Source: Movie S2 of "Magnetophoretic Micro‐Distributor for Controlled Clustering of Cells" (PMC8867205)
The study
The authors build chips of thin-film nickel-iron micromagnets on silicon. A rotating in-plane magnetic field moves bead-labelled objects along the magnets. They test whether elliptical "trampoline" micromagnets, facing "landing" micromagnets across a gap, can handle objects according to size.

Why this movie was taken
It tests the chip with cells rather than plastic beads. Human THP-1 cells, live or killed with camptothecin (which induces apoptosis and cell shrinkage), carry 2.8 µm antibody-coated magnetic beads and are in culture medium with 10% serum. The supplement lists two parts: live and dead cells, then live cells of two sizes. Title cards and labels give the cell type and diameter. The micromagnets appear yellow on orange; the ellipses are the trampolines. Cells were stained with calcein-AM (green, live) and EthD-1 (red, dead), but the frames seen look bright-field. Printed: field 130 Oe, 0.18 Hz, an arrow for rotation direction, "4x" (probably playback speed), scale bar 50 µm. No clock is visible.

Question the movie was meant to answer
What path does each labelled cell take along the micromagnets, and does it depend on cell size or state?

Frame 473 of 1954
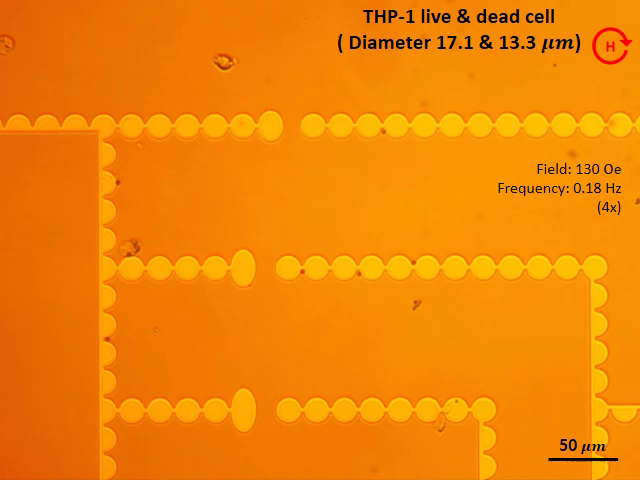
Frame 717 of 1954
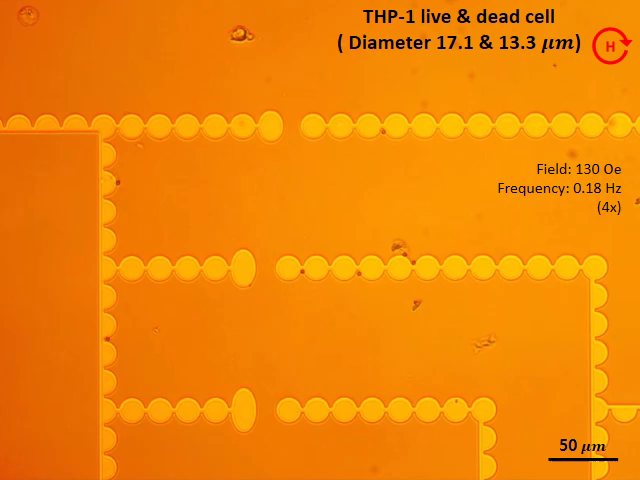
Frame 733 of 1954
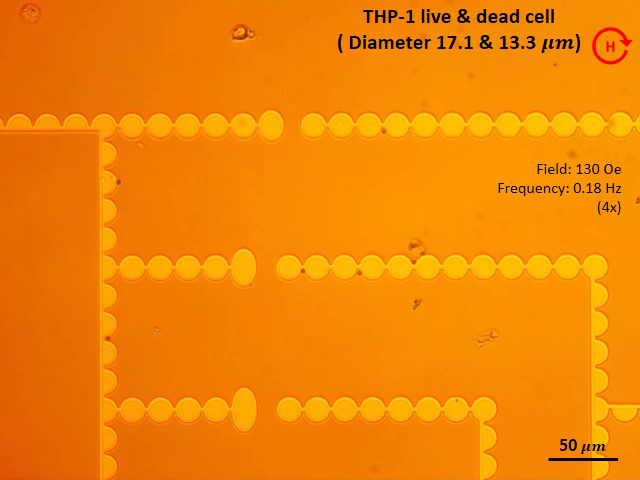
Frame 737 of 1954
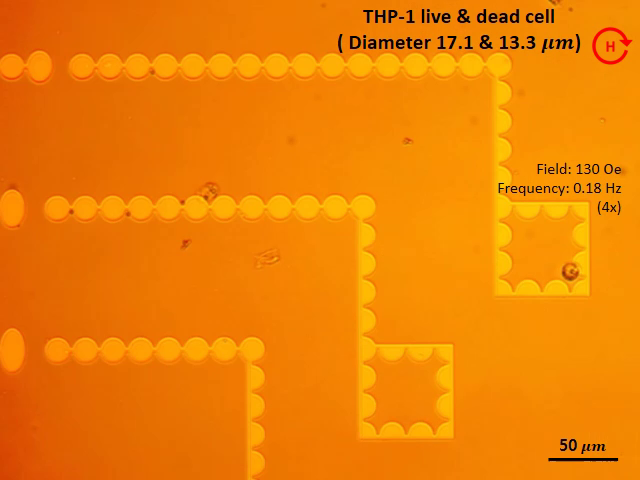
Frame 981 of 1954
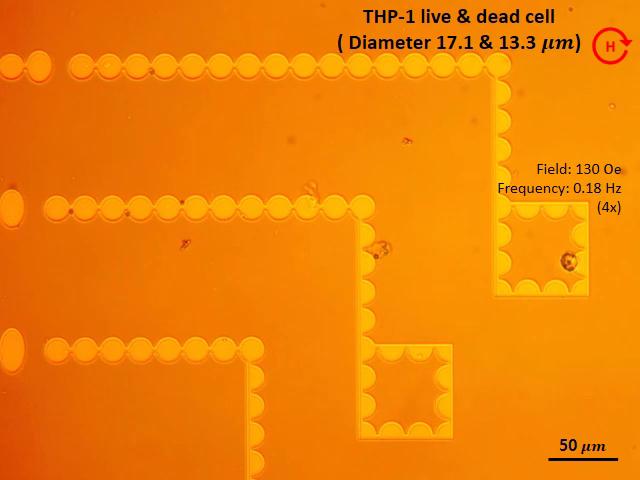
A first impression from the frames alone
Untethered bodies share one drift direction at very different speeds, suggesting a hidden shear flow over the chip. Seen: the untethered bodies all move outward along the landing rows and up across them, at roughly 50-60 degrees to the rows. Estimated from the sheets against the scale bar, the pale ragged body moves about 0.2-0.3 µm per frame throughout. The rounded cell and the diamond-shaped body are slower. A strongly defocused elongated body, followed through frames 1004, 1060, 1116 and 1129, moves about 2-2.5 µm per frame along nearly the same line, about ten times faster. Established: near a wall, flow speed rises with height. Inference: the medium flows steadily over the chip, and defocused bodies higher up ride faster fluid. This revises the earlier reading of unrelated drift. It matters for sorting because a larger cell reaches higher into the shear, and the flow has a component in the crossing direction, so hydrodynamic push is an unconsidered contributor to size-dependent release. Flow cannot dominate: the live cell climbs and descends its chamber walls at similar average speeds, and the dead cell descends its column against the flow. No drift measurement was available for the first-gap crossing at frames 41-409.

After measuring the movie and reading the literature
Slow hidden current carries loose debris over chip
In one movie of a magnetic cell-sorting chip, 11 of 11 well-tracked loose bodies drift the same general way, and the blurred ones, probably higher in the liquid, go several to about forty times faster, so the liquid is probably flowing slowly; whether that affects sorting is untested and looks minor.

What cannot be tested comes first: no movie measures height, reverses the flow or seals the channel. A current is therefore inferred from loose bodies, and any effect on sorting is untested.

The movie shows bead-labelled cells walked along micromagnets. In its four live/dead clips, 11 of 11 distinct main tracks of loose bodies point 55-80 degrees above the rows. Four of four sharp bodies, including a free cell about 16 um across, move 0.06-0.27 um per frame. Seven of seven blurred bodies move 1.0-3.0. The long streak is one object over 33 sampled frames at 2.48 um per frame. Two shadows cross during the first-gap clip, though these rest on few hand-read positions. Stuck specks move 0.001-0.002.

Several results go against a tidy picture. Rechecking small specks at 417-465 found two at 88-90 degrees and one stuck, and a chip-edge check failed at 0.058, so slow specks there carry no weight. Speed against sharpness is only marginal (p 0.05-0.07). One fast body scores sharp, and the most spread-out blob is slower than the streak. Direction varies by 25 degrees.

Still, liquid moving faster away from a stationary wall best explains shared direction with a speed gap. Camera drift is excluded; magnetic pull and tilt fit poorly. Fig. S12 shows a PDMS channel with two open wells, where level or evaporation imbalance would drive such flow; this cause is inferred.

A role in sorting is not supported as a main cause. If flow is 0.4-1.7 um/s at cell-centre height, it adds 1-5% to the drag in the authors' formula, independent of viscosity; at 5.2 um/s it would add 14-16%. However, in serum the formula drag for a 17.1 um cell is 32.5 pN, close to the listed 36.8 pN peak magnetic force. A small push could therefore matter for cells already near threshold. I give that 8%.

The text and Methods passages, Figs. 1, 6 and 7, and supplementary Figs. S6 and S11-S15 show no background flow. Movie S1 is suggestive, with a pause that argues against steady flow; three other movies are not testable. The nearest opened paper drives flow deliberately over micromagnets (PMC11285115). What remains new is an incidental, ordinary current in one movie.

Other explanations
1. Stage or camera drift: excluded for frames 473-1129 by stuck specks; under 1%.
2. Streak is several objects or a compression artefact: 33 consecutive sampled frames on one path; under 2%. Compression does hide faint bodies in the first clip.
3. Magnetic pull by coils on free labelled bodies: would not predict faster motion when blurred. Free sharp bodies show at most 0.29 px at the field period; the streak shows about 2 px, over six cycles with 3.5-4.4 px noise, so for it the test is inconclusive. About 5%.
4. Sliding on a tilted chip: could move sharp bodies; does not explain the fast blurred ones. About 4% alone.
5. Convection or recirculation instead of channel flow: still flow with shear; fits the direction spread. About 30% as driver, not testable.
6. Sticking and friction near the chip: probably contributes to the 0.06-0.27 spread; cannot be separated from height here.

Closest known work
Nearest opened: PMC11285115 (passages): micromagnet chip under syringe-driven flow, where path is the sum of magnetic propulsion and local flow. Same: flow adds to micromagnet transport. Differs: deliberate flow, magnetic particles, no incidental drift found in passages read. Left as new: only the incidental drift in this movie and its rough size.
PMC8867205 (source, opened): drag from own motion sets size-dependent release; no background flow found.
PMC7935980 (passages): bead transport on micromagnet arrays, drag from own motion.
PMC5635017 (not opened, abstract): flow driven by surface tension and hydrostatic pressure, the proposed driver.
Established knowledge: residual flow between open wells and no-slip velocity profiles are textbook.

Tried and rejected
A ragged-body track at 0.50 um/frame jumped to the dead tethered cell; retracked. Speck s4 at 417-465 was wrongly given motion; it is stuck. Specks below 0.1 um/frame there dropped because the chip-edge check failed at 0.058. Earlier count of three sharp specks in sector at 413-465 withdrawn. Rotating debris gave inconsistent periods of 44 and 30 frames, which speaks against a simple one-rotation-per-cycle reading; timing rests on tethered-cell stepping and is inferred. Chamber climb against descent times are similar but uninformative, since motion is phase-locked. Movie S1 registration locked to text, one script failed, redone. Six literature searches found no incidental drift report on this chip.

